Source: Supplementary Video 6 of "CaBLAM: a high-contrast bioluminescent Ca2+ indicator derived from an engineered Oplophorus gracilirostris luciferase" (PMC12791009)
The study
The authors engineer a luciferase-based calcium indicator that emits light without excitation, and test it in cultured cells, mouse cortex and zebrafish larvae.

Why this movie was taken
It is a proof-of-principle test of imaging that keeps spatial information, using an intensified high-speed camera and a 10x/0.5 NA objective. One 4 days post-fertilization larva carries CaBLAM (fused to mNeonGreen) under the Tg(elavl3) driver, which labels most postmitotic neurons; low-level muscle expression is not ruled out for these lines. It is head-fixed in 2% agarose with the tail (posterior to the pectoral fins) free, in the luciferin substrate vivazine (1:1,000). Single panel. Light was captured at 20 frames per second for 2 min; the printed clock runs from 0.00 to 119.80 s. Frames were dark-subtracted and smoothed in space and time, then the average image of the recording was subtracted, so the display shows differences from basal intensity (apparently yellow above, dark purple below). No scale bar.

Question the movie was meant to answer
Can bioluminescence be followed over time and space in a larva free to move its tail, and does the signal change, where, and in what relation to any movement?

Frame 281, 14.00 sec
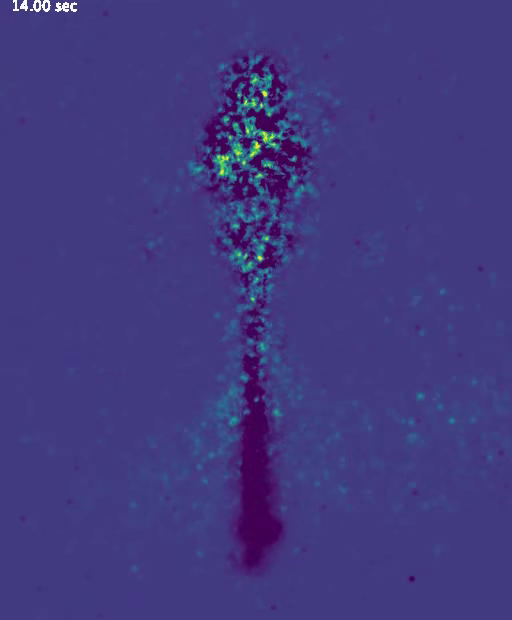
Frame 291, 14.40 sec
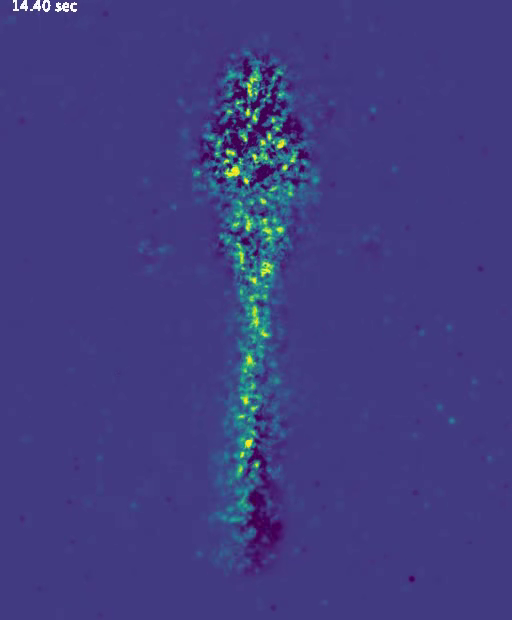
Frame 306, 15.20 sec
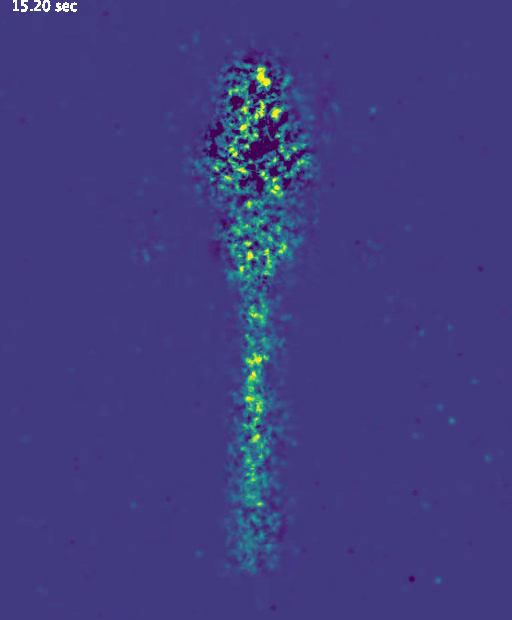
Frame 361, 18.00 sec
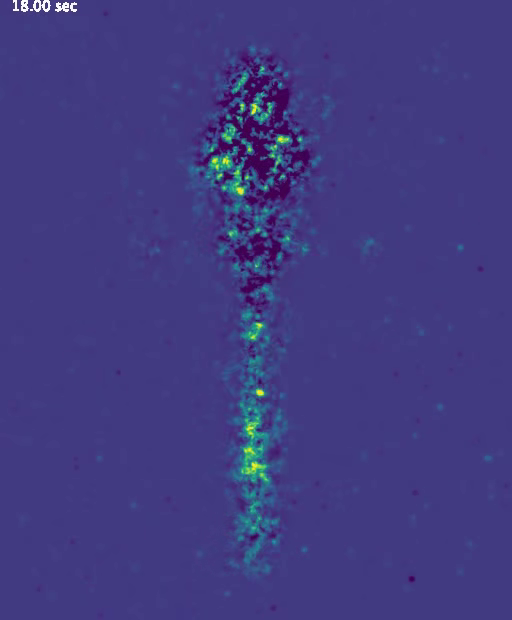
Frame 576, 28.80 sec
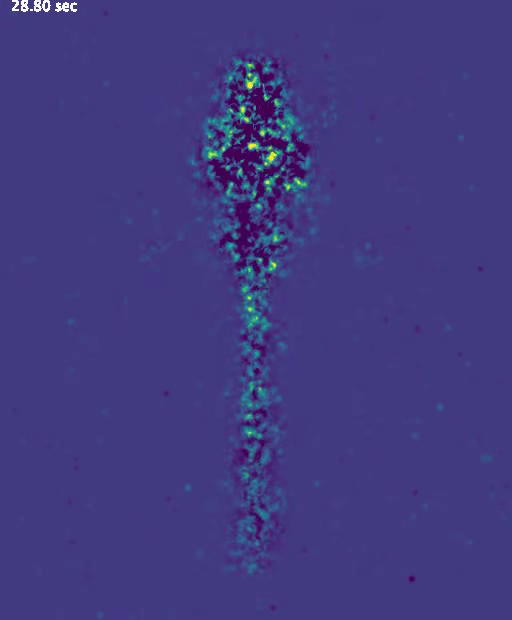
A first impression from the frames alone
The mid-tail stays bright long after one vigorous bout, while the region behind the head resets in about 2 s. Seen: after the 14 s bout the tail is straight by 14.8 s, yet a mid-tail midline band holds a plateau to about 20 s and reaches baseline only near 35 s. The region just behind the head loses most of its rise within about 2 s. After smaller movements (about 45, 85 and 96 s) the same mid-tail clears in a few seconds or less, so indicator unbinding alone should not set the slow decay. Inference: a vigorous bout may leave caudal spinal circuits in a prolonged active state, load them with calcium that clears slowly, or recruit expressing muscle that weak beats do not. A plateau followed by decay fits continued firing better than one passive clearance process. The background does not predict this difference along the body.

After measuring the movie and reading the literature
Tail glow outlasts one hard fish swim
In one young zebrafish, after one violent tail bout, calcium-dependent light in the rear half stayed high for several seconds and took about 20 seconds to fade, while light behind the head fell most of the way within 2 seconds; the authors already show and describe this.

The cause of the lasting glow cannot be settled here: there is no calcium-insensitive control, no cell-type-restricted line, no nerve recording and no raw data, and the effect is seen in full after one bout in one fish.

The observation itself holds. I inverted the colour map and summed light across the full tail width. After the 14 s bout the hindbrain falls from 43 units to 12 in about two seconds and to about 5 by 18-20 s. Mid-tail holds about 30 units to 20 s and returns to zero by 31-35 s. The share of the peak that persists rises along the body, from about 0.2 to about 0.9. Four of five weaker bouts leave at most 2.1 units in the same place; the fifth, at 110 s, is unclear there but clears in the neighbouring segment.

Simple artefacts are unlikely. Few pixels reach the display limits, photon noise about doubles in mid-tail, and its lateral centre does not move. Roll, depth and stirring of substrate are less well excluded.

The first reader's inference is half supported. Ordinary sensor unbinding cannot set the slow decay, because the same tissue clears quickly after small bouts. But a plateau does not show continued firing. CaBLAM is cooperative (Hill 2.6), and simple calcium clearance through such a sensor also gives a plateau followed by a fall. That shape beats an exponential clearly in one segment and only weakly, or not at all, in the other five, so neither account is established. Off-target muscle remains possible, although muscle calcium in zebrafish embryos decays in 1-2 s. Motor-neuron signals elsewhere keep the same decay across manoeuvres.

The source paper already reports the finding. It says caudal regions stayed bright for longer than rostral regions after one large movement, and marks this with an arrow in Fig. 5q. What remains is a modest correction. The authors call it consistent with a travelling calcium wave; in the pixels the rise is near-simultaneous, the slow hump stays in one place, and fading is latest in mid-tail. A wave faster than 0.2-0.4 s per body is not excluded.

Replication is thin. A second large bout is cut off after two seconds and lacks the clear front-to-tail contrast. One of three elavl3 fish in Fig. 5k shows a whole-body plateau; two do not. The result is real in this recording, already published, and mechanistically open.

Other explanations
Rivals 1 and 2 are alternatives for the cell source or mechanism inside the calcium account.

1. Off-target muscle (about 30%). For: authors cannot exclude low expression; one fibre can dominate bioluminescence (PMC5681248); fast-muscle activation grows with movement strength (PMC11697752). Against: cytosolic calcium in embryonic zebrafish muscle decays in 1-2 s (PMC6862566), much faster than 20 s; light is midline with basal width (FWHM 22 versus 20 px), though blur limits this.

2. Sustained caudal spinal firing (about 25%). For: flat plateau. Against: the sensor can make a plateau; motor-neuron aequorin decay did not vary with manoeuvre (PMC5499942), although aequorin is a faster, consumed reporter. No nerve recording.

3. Travelling calcium wave, the authors' wording (under 10%). Against: half-rise at 14.2-14.6 s in all segments, hump fixed at y440-460 from 18 to 30 s, fading latest in mid-tail and earlier at both ends. For: peak and centroid do shift slightly caudal in the first 2-4 s (centroid 413 to 432), which faster front decay also explains. A wave faster than 0.2-0.4 s per body is untestable.

4. Pitch, roll, depth or focus (about 12%). For: supplement says pitch and roll alter counts. Against: no dark/bright pair, no sideways shift, graded 20 s decay. Roll and depth were not measured.

5. Stirring of substrate or oxygen around the free tail (about 8%). For: slow zone lies in the free tail. Against: stationary maximum in mid-tail; Is(nefma) fish decay fast under large movements, but at 1:100 vivazine, not 1:1,000.

6. Clipping or mean subtraction (under 3%): a check.

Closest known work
PMC12791009 (opened; source, nearest): same fish, movie and event, same caudal persistence. Left as new: only the quantification, the small-bout comparison, and evidence against the suggested travelling wave.
PMC5499942 (passages read): GFP-aequorin in spinal motor neurons; larger for escapes than slow swims, rise and decay invariant; no body-axis imaging.
PMC6862566 (passages read): aequorin and Twitch-4 in embryonic trunk muscle; cytosolic calcium decays in 1-2 s, mitochondrial calcium more slowly; measures propagation along trunk and tail; different age and reporter.
PMC11697752 (passages read): jGCaMP7f in fast muscle; activation grows with movement strength; mid-trunk only.
PMC5681248 (passages read): single muscle fibres can swamp neuronal light.
PMC4786674 (passages read): CSF-contacting neurons, decay tau 1.18 s.
PMC9616794 (abstract only): ~60 s sodium-pump hyperpolarization after intense spinal activity, opposite in sign.

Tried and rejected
Lateral shift: noise-profile centre unchanged. Saturation and floor clipping: too small. Tail leaving the box: full-width boxes. Slow phase proportional to bout size: rejected for 4 of 5 small bouts, undecided for 110 s in one segment. My first +3-8 s window gave 4.1/5.4 at 110 s, but it overlapped the 117 s bout, so it was replaced. First logistic-versus-exponential result (delta-AIC 40) was inflated by autocorrelation; binned it is 14-23 in one segment and weak elsewhere. Travelling wave: no moving front. Second large bout as replicate: too short, front contrast absent. Seven literature searches found nothing closer than the source paper.

